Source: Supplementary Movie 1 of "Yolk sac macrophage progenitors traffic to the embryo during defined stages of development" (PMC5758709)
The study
The authors use intravital microscopy and genetic fate mapping in mouse embryos to study how early macrophages and their progenitors develop in the yolk sac, and by which route and when they might reach the embryo (through tissue or through blood vessels).

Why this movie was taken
It belongs to the first description of live yolk sac macrophage precursors. It shows the yolk sac of a Cx3cr1 GFP/+ embryo at embryonic day 10.5. GFP (green) reports cells expressing the fractalkine receptor CX3CR1, here pre-macrophages and macrophages. Vessels carry no separate label; in this imaging their borders were judged from contrast in the green channel, and the yolk sac is autofluorescent. Single panel, epifluorescence; embryos of this age were mostly imaged separated from the mother, in PBS at 37 °C. A white arrowhead in the first frame marks one cell to follow. In the stills taken from this movie, flow is given as bottom to top. The printed clock runs from 0 to 27 s. Scale bar 100 µm.

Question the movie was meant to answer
What does the marked CX3CR1+ cell do over time, relative to the surrounding yolk sac tissue and its blood vessels?

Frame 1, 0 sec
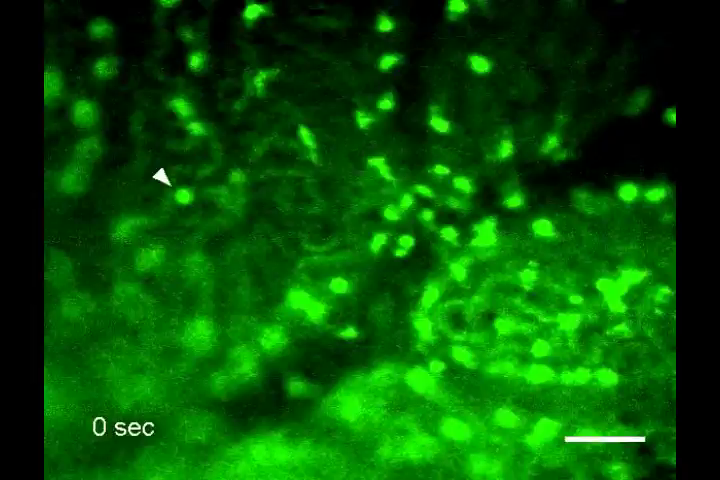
The yolk sac at E10.5 is both a blood-forming tissue and a circulatory bed: an endodermal layer and a mesothelium enclose mesoderm containing a vessel network, perfused by the embryo's heart. From other work, erythro-myeloid progenitors arise here from haemogenic endothelium and give rise to pre-macrophages, which switch on CX3CR1 and mature into macrophages; related cells then populate embryonic organs. How they get there is the open question. A cell crawling through tissue would cover only micrometres per minute, whereas one released into flowing blood could travel hundreds of micrometres within seconds, so 27 s is enough to tell these apart.

At the start, the yolk sac already holds many cells expressing the Cx3cr1-GFP reporter, and they differ in shape. Many are compact and rounded, while others are elongated or irregular, as expected if less mature and more macrophage-like cells coexist, though shape alone cannot stage them. The marked cell is round, with no visible processes, which fits a weakly attached or free cell but does not prove it. Dim channels between autofluorescent tissue are probably vessels, but with no endothelial label, and with out-of-focus cells blurring the depth, one frame cannot show whether this cell lies inside a lumen or is moving.

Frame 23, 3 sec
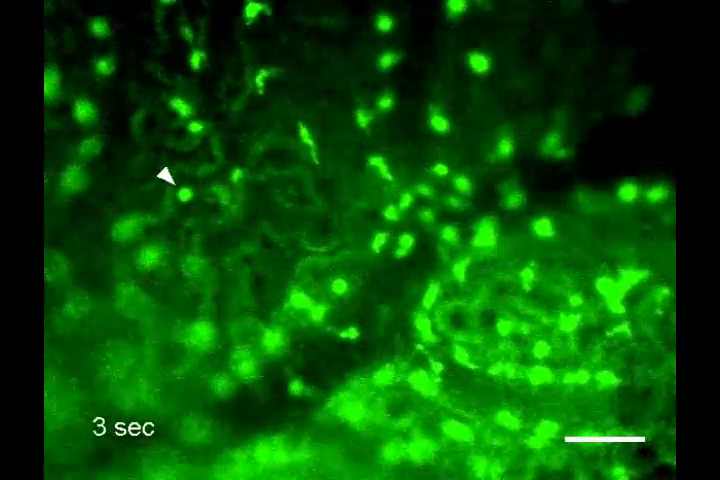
The marked pre-macrophage or macrophage stays where it is for these three seconds. It keeps its round outline and its distance from neighbouring Cx3cr1-GFP+ cells, and its shift of a micrometre or two is about what the surrounding tissue shows. A cell carried freely by brisk flow should have left this spot, so the cell is probably held by adhesion, sits outside the lumen, or lies where flow is very slow. Its roundness therefore does not mean it is free, and three seconds is too short to exclude crawling.

The deeper dim channel, by contrast, already carries a cell. Between 1 and 3 s a small, faint reporter-positive cell runs along it, passes the cluster of resident cells and crosses the dark space to the far edge, covering nearly 500 µm at about 240 µm/s. That speed and the course along the channel fit only transport in fluid, so the channel is very probably a perfused vessel. Nearly all other reporter-positive cells hold position, as a resident population would. One at the far edge of the field is gone within the first second, possibly swept away. Thin processes now resolve on a cell beside the channel, probably through sharper focus rather than new protrusion.

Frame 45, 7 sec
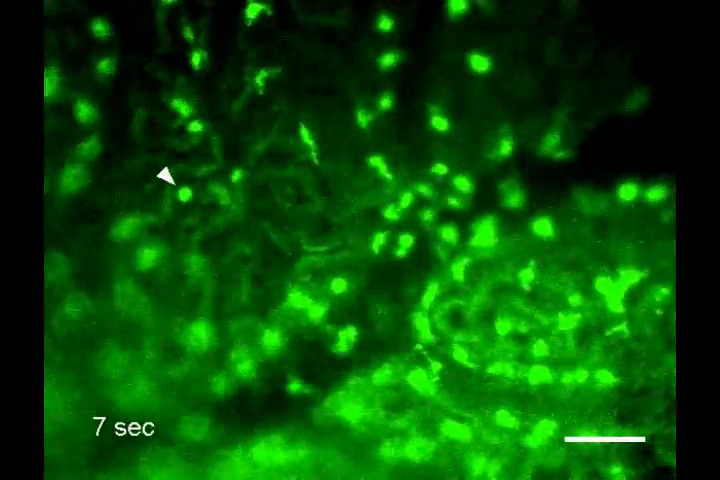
The marked cell is still held in place after seven seconds, round and at the same distance from its neighbours. Retention against any brisk flow is now firmer, but crawling at micrometres per minute would still be barely detectable.

The change comes in the deeper channel, where another Cx3cr1-GFP+ cell, or a small clump, arrives with the flow. A hazy signal enters the channel upstream at about 6.5 s, moves past a small resident cell in the dark space, and by 7 s lies over the small process-bearing cell at the channel edge, having covered about 160 µm in roughly 0.6 s. The lobed mass at that spot, twice the size of the resident cell or more, is therefore probably the newcomer overlapping the resident cell in projection; a macrophage could not crawl or spread this far in a fraction of a second. Nearby cells keep their positions and sharpness, so tissue movement or a focus change is unlikely. This is a second sign that the channel is perfused. Whether the newcomer touches the resident cell or merely passes over it at another depth is not shown, and its haziness upstream suggests that it came from out of focus.

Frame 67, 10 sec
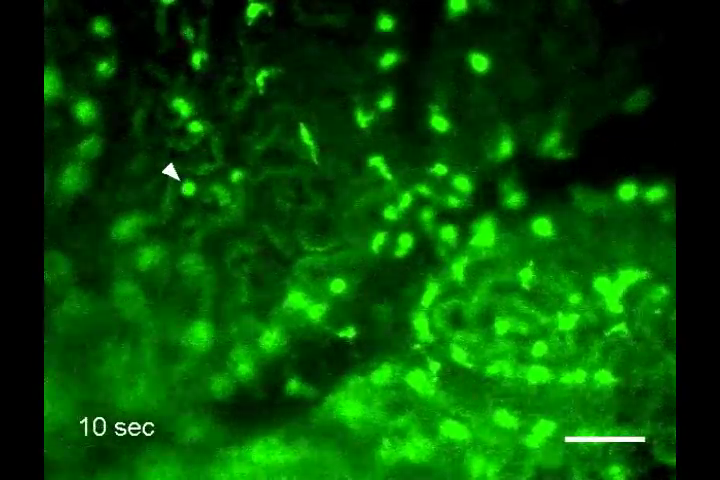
The marked cell starts to move after about nine seconds at rest. It shifts roughly 8 µm relative to its stationary neighbours, mostly around 9-10 s, in the direction given for flow. Several micrometres in about a second is far too fast for crawling, yet far slower than free transport, so flow is probably dragging or rolling it as its adhesions give way. It stays round, with no leading process. This favours a position inside a vessel over the extravascular alternative, but the vessel wall is still unresolved.

The cell over the process-bearing resident moves on almost at once, leaving that resident unchanged. It runs along the channel, past the cluster and across the dark space to the field edge, about 500 µm in under two seconds, compact when slow and streaked when fast. It advances in surges, with near-pauses between them, roughly every half second. Such a rhythm fits pumping by the embryonic heart, which beats at about 1.5-2 per second in slightly younger cultured mouse embryos (PMC7403774), although the heartbeat is not recorded here. The channel is thus very probably a perfused vessel carrying Cx3cr1-GFP+ cells past resident ones.

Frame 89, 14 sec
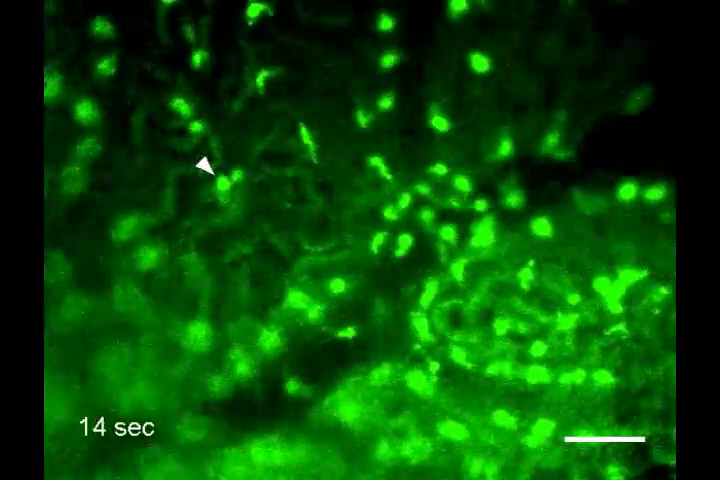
The marked cell is now clearly travelling: it covers about 45 µm in three to four seconds while its Cx3cr1-GFP+ neighbours stay put. It first continues in the direction given for flow, then turns across it, fastest around 11-12 s and slower as it reaches a small stationary reporter-positive cell, which it now touches or overlaps in projection. About 10 µm/s rules out crawling. The bend suggests the cell is following a curved, narrow vessel, although its walls are not resolved.

The cell stays compact, so passive transport remains likely. The uneven pace fits rolling on weak, short-lived adhesions (in other vessels leukocytes roll at similar speeds), but slow flow or a tight fit in a small branch would look alike.

In the deeper channel, a reporter-positive cell enters at about 13 s and by 14 s lies beside the cluster downstream. It can be followed step by step over some 330 µm in just over a second, nearly 300 µm/s, again in surges and near-pauses. The marked cell therefore travels far slower than cells carried in the larger vessel.

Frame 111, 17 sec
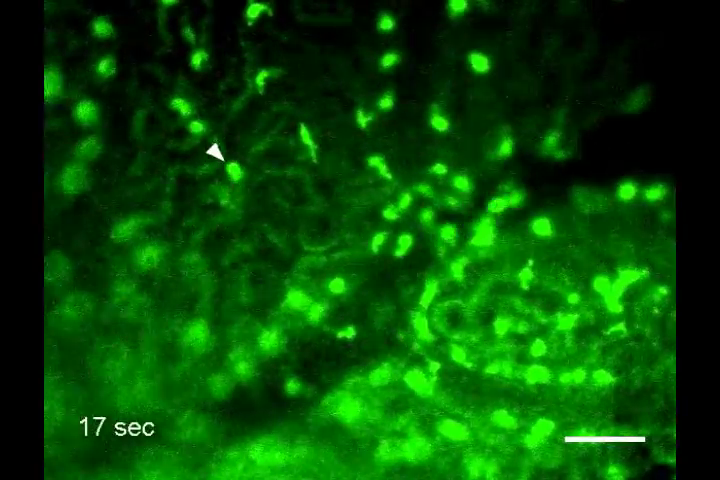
The marked Cx3cr1-GFP+ cell slows to a creep while it overlaps the small resident cell, then moves off it. From 14 to about 17 s it advances only some 12 µm, near 4 µm/s, without a clear stop; it then quickens to 10-15 µm/s, mainly in the direction given for flow, for a total of roughly 20-25 µm. Even the creep is too fast for crawling. The two cells share one outline, so its elongation is probably overlap rather than a protrusion. Brief adhesion to the resident cell would explain the slowing, but squeezing past it or a local lull in flow would also fit.

The deeper channel gives a fair reading of bulk flow. A reporter-positive cell enters around 16 s, passes near the process-bearing cell, runs on as a streak and by 17 s lies beside the cluster. It travels about 250 µm/s on average in the given flow direction, in surges and near-pauses, tens of times faster than the marked cell, while the resident cells stay put. Marked and free-flowing cells thus probably travel in different vessels or under different wall contact.

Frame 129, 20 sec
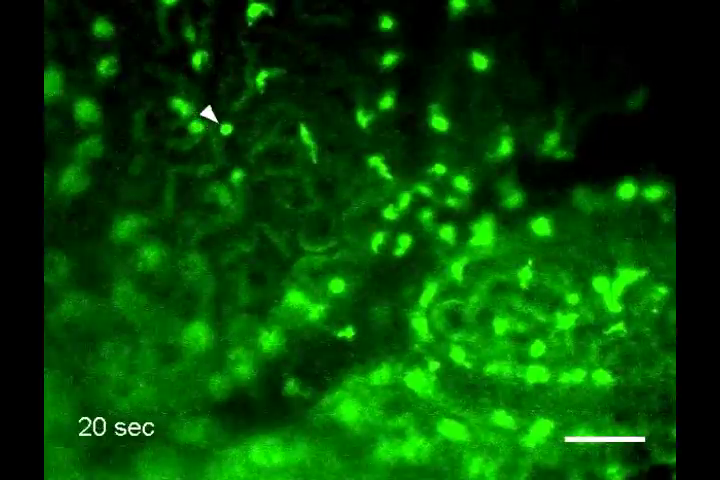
The marked Cx3cr1-GFP+ cell comes clear of the small resident cell by about 18 s and is again compact and round, so its elongation at 17 s was overlap, not a protrusion. The resident cell stays put. The marked cell then travels about 50 µm in the given flow direction, at roughly 10 µm/s until 19 s and a few times faster just before 20 s. Speeding up without extending any process argues for passive transport by blood. The slow phase probably reflects lingering wall contact or a tight passage, and the acceleration either loss of adhesion or entry into faster flow; a faint edge along its path may be the vessel wall.

The reporter-positive cell beside the cluster at 17 s leaves with the flow. A single cell then appears at two successive points across the dark space and is gone by 19 s, giving about 200 µm/s if it is the same cell. Dark areas there are therefore probably perfused lumen. Nearly all other labelled cells hold position.

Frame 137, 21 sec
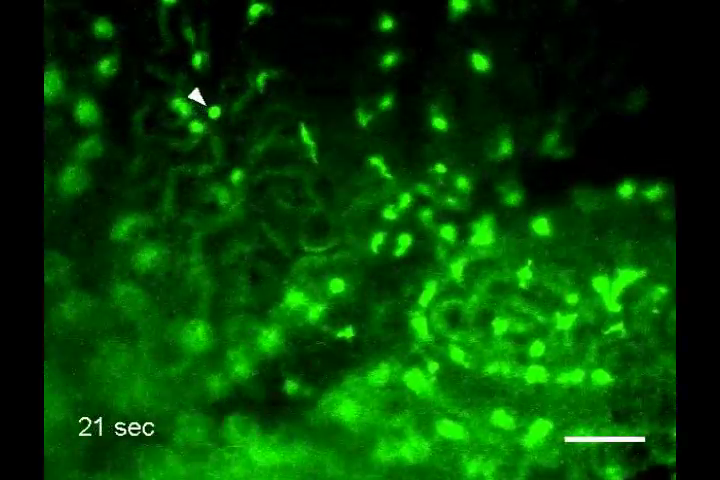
The marked Cx3cr1-GFP+ cell keeps travelling but no longer at its burst speed. It covers about 25 µm in just over a second, roughly 20 µm/s, creeping at first, jumping forward around 21 s, then slowing again. The cell bends slightly across the given flow direction as it passes a pair of stationary reporter-positive cells, which neither move nor stop it. It stays round and without processes, so blood is probably still carrying it along a narrow, curved vessel. A faint band lying along its recent path is consistent with that vessel, but no wall is resolved.

The acceleration before 20 s was therefore not a lasting release into fast flow. Intermittent wall contact could give this stop-and-go pace, and so could pulses of the embryonic heartbeat or changes in vessel width; one cell cannot separate them. No labelled cell is clearly seen passing along the deeper channel, and the resident cells hold position, so the movement is not tissue drift.

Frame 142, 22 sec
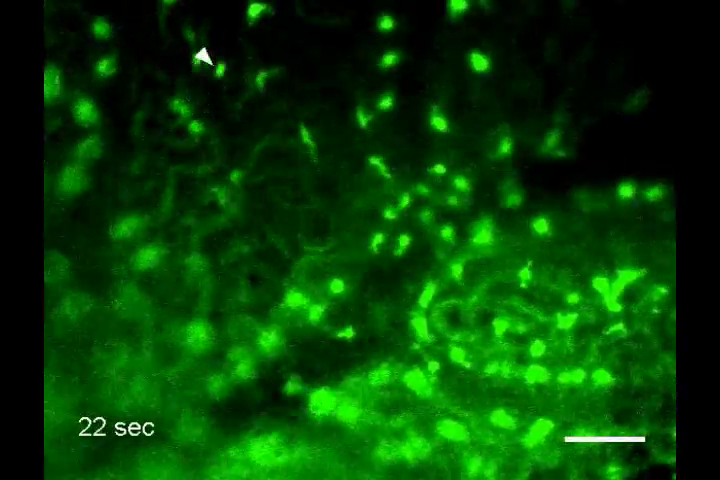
Blood flow now carries the marked Cx3cr1-GFP+ cell faster than at any earlier point. It travels about 50-55 µm in under a second, roughly 60-70 µm/s, mainly in the given flow direction, building speed early and then largely keeping it. The pair of resident cells stays behind. The cell's slight stretch along its path may be motion blur rather than squeezing. Such speed without visible processes argues strongly for intravascular transport and makes sustained rolling less likely; the cell has probably lost most wall contact or entered a better-perfused vessel, still unresolved.

In the deeper channel, a hazy reporter-positive mass probably approaches from out of focus, sharpens beside a small resident cell in the dark space, well upstream of the process-bearing cell, nearly stalls, then advances about 25 µm along the channel edge. Its size suggests a clump or a defocused cell. It moves well below the few hundred µm/s of earlier cells there, so speed varies even in one channel, probably with heartbeat or wall contact, and the gap between the two vessels is no longer consistently tens of times.

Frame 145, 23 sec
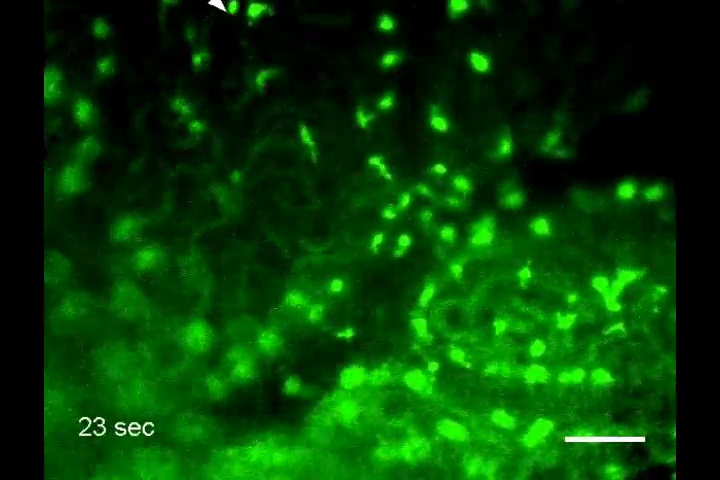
The marked Cx3cr1-GFP+ cell now travels at a speed expected of a cell carried in blood. It covers about 80 µm in roughly 0.6 s, near 140 µm/s, with almost equal steps in the given flow direction and a slight bend near the end, and reaches the edge of the field beside a stationary reporter-positive cell. The steady pace and compact shape make sustained rolling unlikely. It has probably entered a wider or faster vessel; a single heartbeat surge, which in the deeper channel lasts only a few tenths of a second, would not keep it moving this evenly. It now approaches the few hundred µm/s seen in the deeper channel, so the earlier contrast between the vessels was probably a passing phase of contact or confinement.

In the deeper channel, the bright lobe of the mass creeps, then jumps about 30 µm along the edge, while its dimmer companion stays put. The mass was therefore probably a moving cell overlapping a retained or resident one, not a single clump.

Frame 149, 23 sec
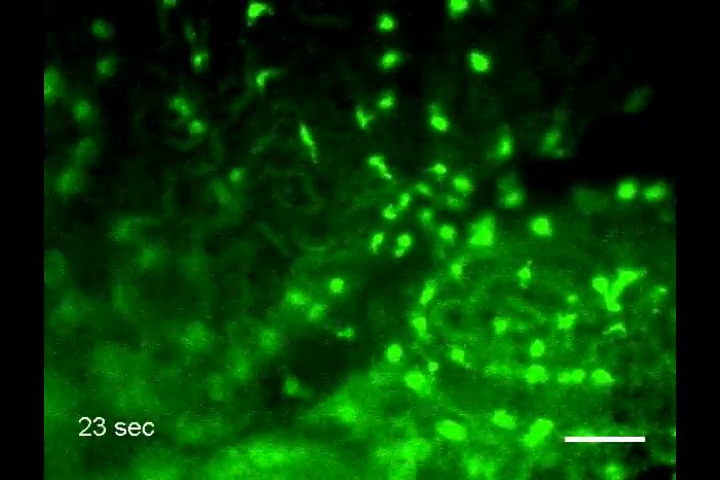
Blood flow has carried the marked Cx3cr1-GFP+ cell out of view. It is last seen beside the stationary reporter-positive cell, then disappears within a fraction of a second while that neighbour stays. After its fast, steady approach, exit along the vessel is the likely reading, though the final step and the destination are not seen, so the movie does not show it reaching the embryo.

In the deeper channel, the bright cell moves on along the edge by about 60 µm in roughly 0.6 s, in uneven steps that peak near 120 µm/s. It now resolves as one compact cell, while its dim companion stays behind, which supports two separate cells rather than a clump. Its spurts recall the surges of earlier cells in this channel, so a pulse of flow could drive this advance without any release from the wall. Its low speed, about a third of theirs, does suggest near-wall flow or wall contact. It had crept while the marked cell sped steadily past, so the two vessels were not being driven in the same way. Defocused resident cells fade together without moving, probably through a focus shift rather than departure.

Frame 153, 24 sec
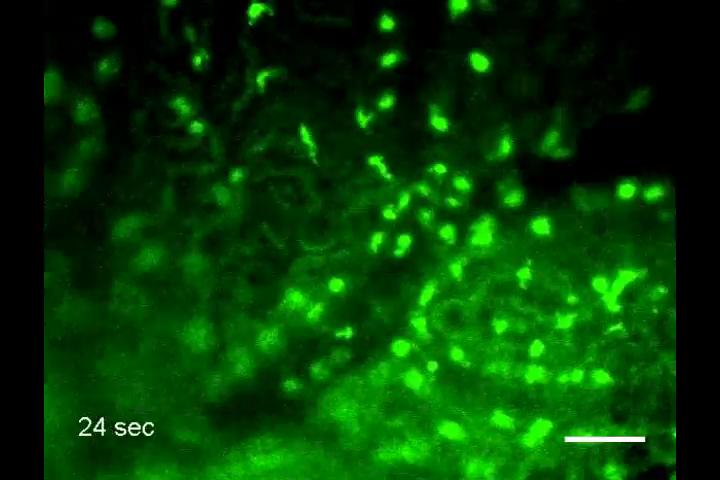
Another Cx3cr1-GFP+ cell, or a small group, probably passes along the deeper channel, while the marked cell does not reappear. A small stationary reporter-positive cell in the dark space briefly gains a larger, brighter, lobed outline. A fraction of a second later it is compact again, and two fainter spots lie about 35 and 70 µm further along in the given flow direction. If these came from the mass, they moved at a few hundred µm/s, in line with the earlier bulk-flow estimate; they could be two cells or one recorded twice by frame blending.

The cell at the channel edge has slowed again. It hesitates, jumps about 15 µm, then slips slightly back, a net gain near 10 µm. Spurts with pauses between them fit pulsatile flow, while the small gain suggests slow flow near the wall, wall contact or both. The dark channel now extends further upstream, which could be vessel distension, but a focus shift is at least as likely. Resident cells hold position.

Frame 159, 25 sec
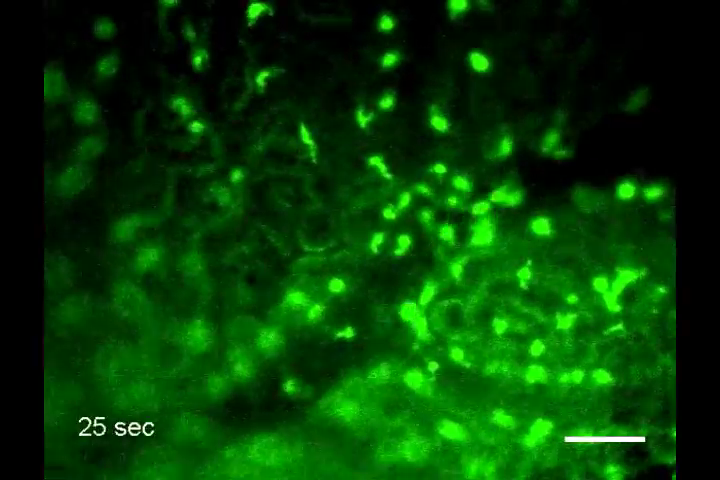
Blood is carrying two Cx3cr1-GFP+ cells together down the middle of the deeper channel. The faint spots seen at 24 s advance about 280 µm in roughly a second, in the given flow direction, and now lie within the downstream cluster. They streak when fast and resolve as two compact cells about 30 µm apart when slower. Keeping that spacing at changing speed makes two cells likelier than one recorded twice. They pass the process-bearing cell and the resident cluster, which stay put.

The cell at the channel edge progresses again, but gains only about 45 µm. It creeps at first, then reaches roughly 100 µm/s as it slides past a stationary elongated cell. Its faster and slower moments tend to coincide with those of the pair, so both paths probably share one lumen and one pulse, most simply that of the embryonic heart. A common pulse can set their rhythm but not the several-fold gap in average speed: flow is slower near the wall, and brief adhesion probably adds drag. The late acceleration could be release or a pulse.

The marked cell does not return, consistent with one-way carriage downstream.

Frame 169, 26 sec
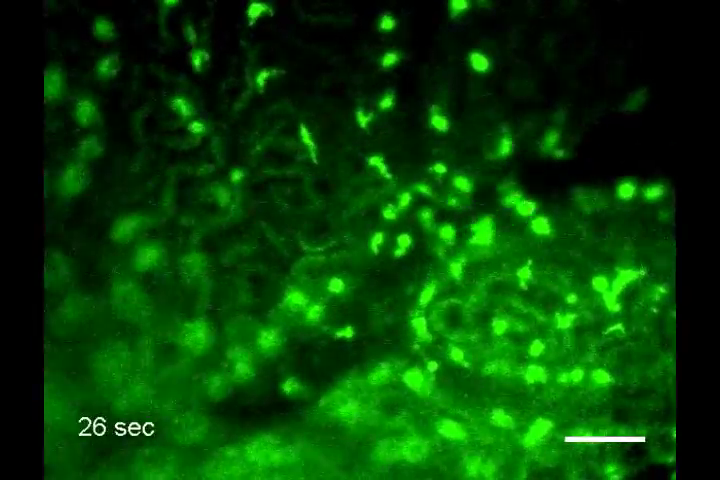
The slow cell in the deeper channel now moves with the bulk flow, while the faster Cx3cr1-GFP+ cells ahead of it are swept out of view. After a brief near-pause, which the pair shares, the slow cell slides past the elongated resident cell and through the downstream cluster in surges, averaging about 130 µm/s and covering roughly 200 µm in all. Surges come about every half second and coincide with those of the pair while both are in view, so the pauses probably mark the troughs of a common pulse. Its average speed has nevertheless risen several-fold since it crept along the edge, so it has probably lost wall contact or shifted into faster flow as well.

The pair seen at 25 s leaves the cluster as one streak through the sharply dark space beyond it. It averages 200-300 µm/s, faster in each surge, and reaches the field edge within a second or so, though whether both cells are in the streak is unresolved. The former slow cell ends near where the pair had been, which together with the shared rhythm strengthens the case for one lumen, with the dark space as its continuation.

The resident cells hold position, and the marked cell does not reappear.

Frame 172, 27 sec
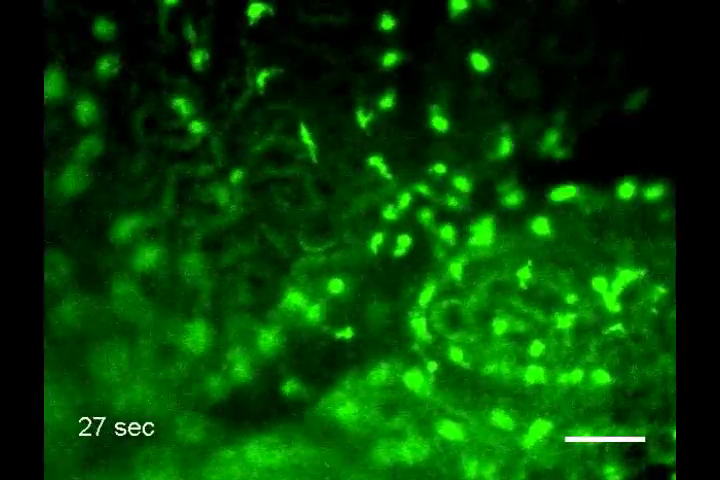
Blood flow carries the former slow Cx3cr1-GFP+ cell onward in the deeper channel, again with a pause. It gains only about 7 µm beside the resident cells of the downstream cluster, nearly stops, then advances about 45 µm toward the field edge in a fraction of a second, at 200-300 µm/s. Its elongation along the path is probably motion blur. This pause and surge continue the half-second rhythm of the preceding seconds, so a trough between heartbeats is the likelier cause, although brief contact with the wall or a resident cell cannot be excluded. A small resident cell upstream briefly looks larger and brighter, probably because another reporter-positive cell passes or pauses there, though neither its arrival nor its departure is seen.

The marked cell does not return. Across the movie, it stayed put for about nine seconds, moved haltingly, then sped out of view while resident cells held position. That strongly supports intravascular transport over crawling, but the movie shows neither how it was released nor where it settled.

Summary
The E10.5 yolk sac holds Cx3cr1-GFP+ pre-macrophages and macrophages in a tissue crossed by vessels that the embryonic heart probably perfuses. Most reporter-positive cells stayed put throughout, including elongated and process-bearing ones, so the population is largely stationary on this timescale. The marked round cell held its place for about nine seconds, then moved at roughly 10 µm/s along a bent path. It slowed to about 4 µm/s while overlapping a small resident cell at 14-17 s and came clear by 18 s. Its pace then varied, reaching about 140 µm/s before it left the field at about 23 s. It never extended a visible process, so blood probably carried it, with intermittent wall contact, narrow passages or uneven flow setting the pace. In the deeper channel, other reporter-positive cells passed from the first seconds onward (at about 1-3, 7-9, 13-15, 16-18 and 24-26 s), averaging 240-280 µm/s and advancing in surges about twice per second. One crept along the edge at 22-25 s before speeding up, while two others travelled down the middle.

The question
The marked CX3CR1+ cell starts stationary, detaches or is freed, travels haltingly past resident cells and then leaves quickly in the given flow direction. The movie answers this clearly for the cell's behaviour: compare 0 s (at rest), 14 s (displaced beside a resident cell), 21 s (beyond the next pair) and 24 s (gone, neighbours unmoved). It answers only partly for the vessels. The authors' caption describes this cell as entering the bloodstream. Speed, direction and the curved path strongly support transport inside a vessel over crawling, but no wall is labelled, so a crossing of the wall is not seen. The movie does not show whether the cell was already in the lumen at 0 s, what released it, or whether it reached the embryo.

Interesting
First, the marked cell slowed to a creep for about three seconds where it overlapped a resident reporter-positive cell. This could mean brief adhesion between them, but a tight passage or a lull in flow is as likely; confidence is low. Labelling endothelium and plasma, imaging in depth and blocking integrins or selectins would separate these.

Second, cells in the deeper channel surged and nearly paused about twice per second, and at 24-26 s a cell at the edge and two in the middle tended to do so together while their average speeds differed several-fold. The rhythm fits the embryonic heart, which beats at about 1.5-2 per second in cultured E9.25 mouse embryos (PMC7403774); wall adhesion or slower near-wall flow could explain the speed gap. Confidence is moderate for both, since the heart was not recorded and about five distinct images per second could disguise a faster beat. Tracking red cells or inert beads at higher speed, with the heartbeat recorded, would test the rhythm and give the expected speed without adhesion.

Third, rounded cells include both movers and cells that stay, so shape does not predict mobility here. Stationary round cells may be awaiting release, or may be outside vessels; this is a guess. Longer imaging with a vessel label and a maturation marker, scoring which cells leave, would test it.

